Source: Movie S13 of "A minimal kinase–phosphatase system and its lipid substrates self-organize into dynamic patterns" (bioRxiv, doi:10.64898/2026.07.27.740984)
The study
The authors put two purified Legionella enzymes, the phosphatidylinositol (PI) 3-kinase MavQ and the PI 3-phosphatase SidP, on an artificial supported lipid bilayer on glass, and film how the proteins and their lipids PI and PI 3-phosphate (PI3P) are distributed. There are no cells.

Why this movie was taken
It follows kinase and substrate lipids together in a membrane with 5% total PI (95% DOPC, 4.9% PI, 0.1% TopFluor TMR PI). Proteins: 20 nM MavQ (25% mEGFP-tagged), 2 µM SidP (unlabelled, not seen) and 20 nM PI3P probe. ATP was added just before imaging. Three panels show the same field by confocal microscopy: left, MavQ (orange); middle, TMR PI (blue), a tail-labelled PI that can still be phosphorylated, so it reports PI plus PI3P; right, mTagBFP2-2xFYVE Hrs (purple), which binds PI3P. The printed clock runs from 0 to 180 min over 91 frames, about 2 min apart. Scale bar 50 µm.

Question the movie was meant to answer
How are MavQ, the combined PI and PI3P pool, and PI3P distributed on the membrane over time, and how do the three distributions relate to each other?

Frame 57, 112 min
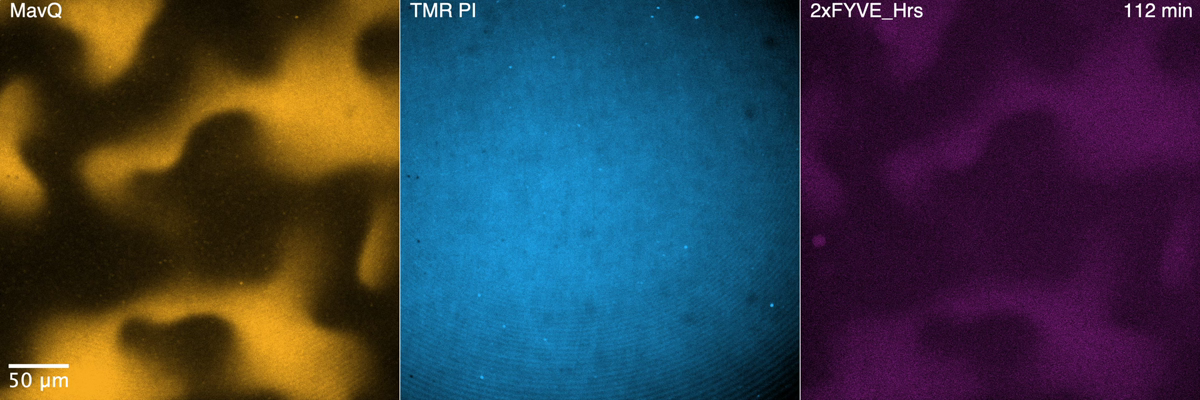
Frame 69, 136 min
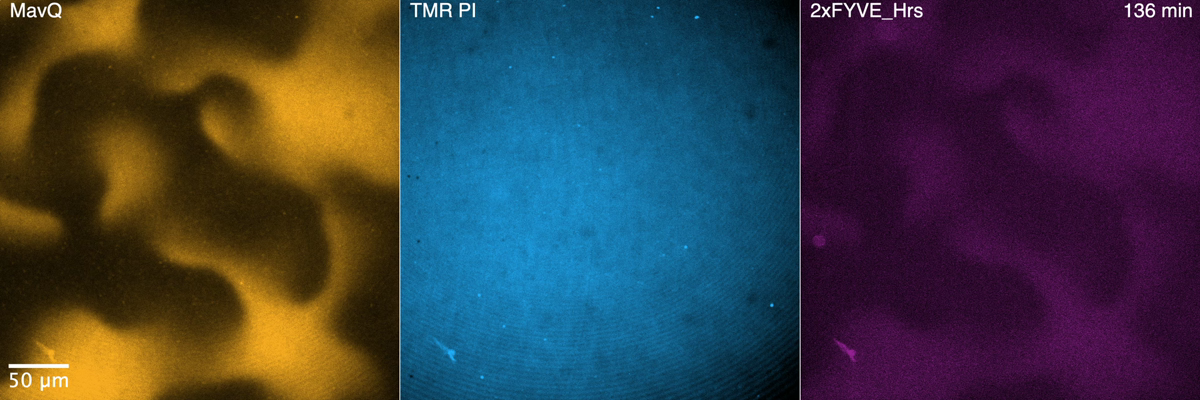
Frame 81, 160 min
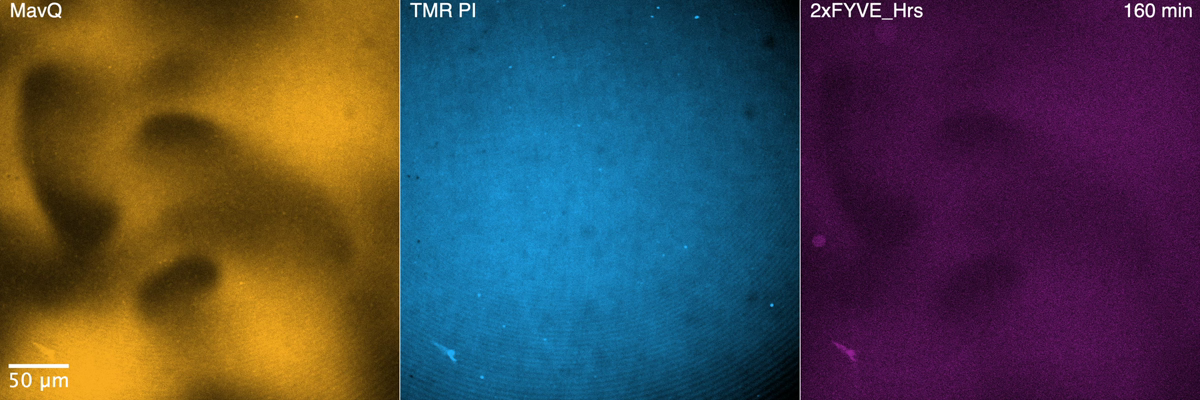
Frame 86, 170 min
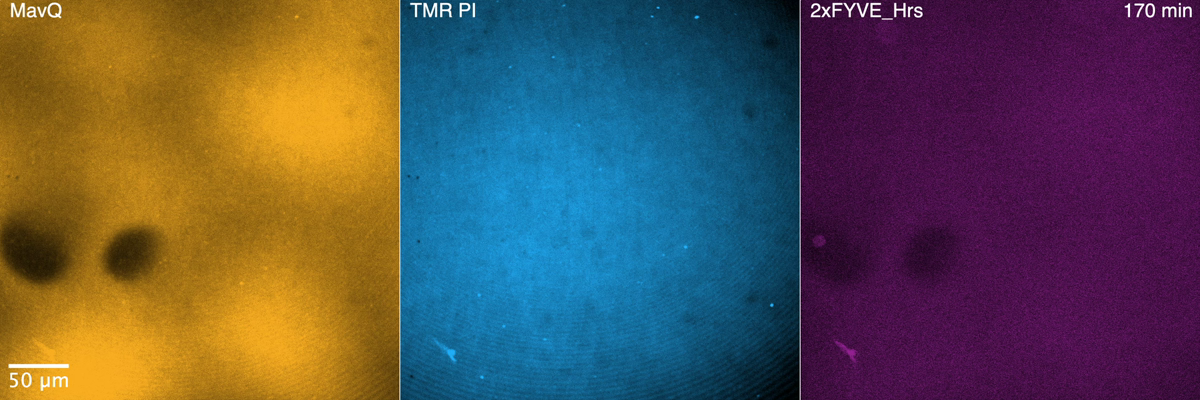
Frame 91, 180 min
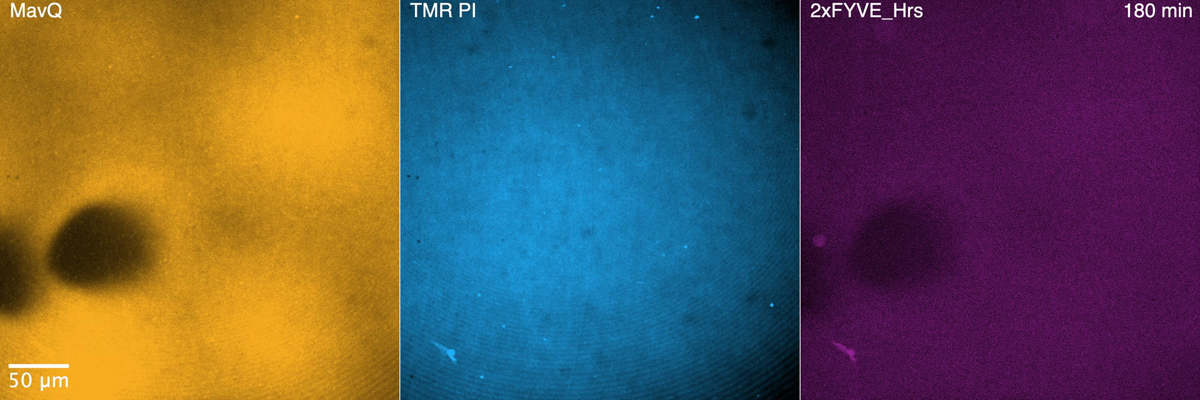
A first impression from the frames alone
The pattern inverts from kinase waves on cleared membrane to cleared pockets in a kinase sheet. MavQ covers about a third of the field up to about 136 min, then over 70% by 160 min and over 90% by 164 min, with FYVE following. After more than two hours of cycling the minority phase becomes the majority within about 25 min. MavQ in cleared membrane had been brightening for about an hour, so a slow variable (bound MavQ, SidP activity, ATP/ADP) may carry the circuit from excitable or oscillatory toward a high-PI3P state. One replicate cannot separate this from neighbouring regions briefly activating in phase.

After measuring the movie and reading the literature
Kinase waves merge into a near-complete sheet
In one of four films with the same enzymes and 5% total PI, more than two hours of travelling waves on an artificial membrane gave way within about 25 minutes to kinase almost everywhere, although one cleared pocket then grew again.

The cause is untested: SidP was not imaged, nothing was added late, and there is one field ending 14-24 min after the change. The change itself is real. MavQ, a kinase that makes PI3P, and SidP, a phosphatase that removes it, normally form travelling bands. Here MavQ coverage crept from 0.19 at 30 min to 0.39 at 140 min, then reached 0.73 at 160 and 0.96 at 170 min, and three thresholds agree on the jump. The steady lipid channel and a pocket that stayed dark argue against focus, gain or illumination.

It was prepared slowly. An upper-right patch stopped cycling from about 50 min; elsewhere peaks shrank and troughs rose. Then all 12 tiles rose within the same 10 min. Earlier bright episodes lasted a median 4-6 min, whereas 89% of sites stayed bright at least 16 min to the end. This weakens, without excluding, temporary phase alignment.

Takeover was not final. One pocket, the only one measurable, grew from 518 to 3,746 µm², its clearing edge moving about 4.6 µm/min, near the paper's 4.0 µm/min. Some removal of MavQ therefore persisted. The PI3P probe did not brighten overall inside bright membrane; it gained mainly in area.

Of four films with the same proteins and 5% total PI, only this one jumped. Two others slowly became majority MavQ and one declined. MavQ on cleared membrane rose in 4 of 4, but S14 came close to this film's cleared-to-bright ratio without jumping, and S3's full mix stayed flat. A rising background is therefore not shown to be the trigger.

The paper already says a uniform coat may follow transient patterns at low SidP ratio or high MavQ, and shows majority-MavQ fields with holes. One lower-SidP panel of its survey goes from waves to a near-uniform coat. It places this film's protein concentrations in the dynamic regime and shows the film only as separate bands. Its Fig. S5C shows MavQ binding rising for hours, with a second phase near 3 h when inactive SidP is present.

I infer slow MavQ accumulation across the paper's regime boundary, about even odds; phase alignment, declining SidP or a chamber disturbance remain. What is left as new is the late, abrupt timing in one film and the regrowing pocket: a new case of a known outcome. Longer films at several positions, with SidP imaged or replenished, would decide.

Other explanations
1. Temporary alignment of wave phases, or a slow field-scale swing, about 25%. For: all 12 tiles rise together, a pocket regrows, and the observation after takeover is near one earlier recurrence time (16-20 min). Against: bright time far exceeds earlier completed episodes, troughs rose for an hour, and the locked plateau brightened as well.

2. Falling SidP activity or an event specific to this chamber, such as evaporation of the open drop, about 20%. For: abrupt and in 1 of 4 films; debris appears at about 118 min. Against: the debris precedes the jump by about 40 min; a clearing edge still moves at about 4.6 µm/min, so some removal activity persists. SidP is unmeasured.

3. ATP exhaustion, under 5%: 100 nmol ATP against 2 pmol MavQ (arithmetic from the Methods); losing ATP should lower PI3P (inference).

4. Focus, gain, illumination or display, under 3%: TMR PI and texture steady, dark pocket stays dark, FYVE rises.

5. Phototoxicity, under 5%, not directly tested here: the paper's dark control at 10 nM MavQ also gave majority-MavQ labyrinths, though not a near-full sheet (Fig. S2F).

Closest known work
Nearest: the source paper, PMC13483921, read through its supplement PDF and figures. Same: system, and a uniform coat after transient patterns. Left as new: its late, abrupt timing in one film whose concentrations the paper places in the dynamic regime, plus a pocket regrowing afterwards.

PMC8617498 (passages opened): PIP5K and OCRL on supported bilayers drive a large membrane smoothly to a PI(4,5)P2-dominated state, with bistability in small corrals. Same: opposing lipid enzymes ending in a kinase-dominated membrane. Differs: no preceding travelling waves in the passages read; size selects the state.

PMC8175580 (passages opened): MinDE; lists waves, homogeneous pulsing and quasi-stationary patterns and shows bulk height selects the pattern. Differs: proteins, and height rather than elapsed time.

PMC8155659 (passages opened): MinD membrane affinity selects standing waves. Differs: no late takeover in the passages read.

PMC9470164 (abstract only): PIP5K binds its product cooperatively.

The 2021 cell study of MavQ-SidP cited by the source was searched for and not found.

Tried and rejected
Rejected: display, gain or focus change; threshold effect; rising PI3P signal within bright membrane; 'takeover complete' (a pocket grew sevenfold after 166 min).

Came out against my reading: cleared-to-bright ratio nearly as high in S14 without takeover; detrended background-coverage r = -0.38, the raw r = 0.97 being background with time; S12 coverage falling; S3 full mix with flat background; S6 20 nM x100 without takeover.

Corrected: my first report said rising cleared-membrane MavQ occurs in all other movies; it is 4 of 4 same-protein 5% PI films, not S3 or every S6 panel. A first S11 measurement included part of the FYVE panel and is replaced by a check. Display scales may differ between films, so absolute comparisons are weak; S6 is also vignetted, so only within-panel trends were used. Two-pocket statistics are impossible, as only one pocket stayed in view.

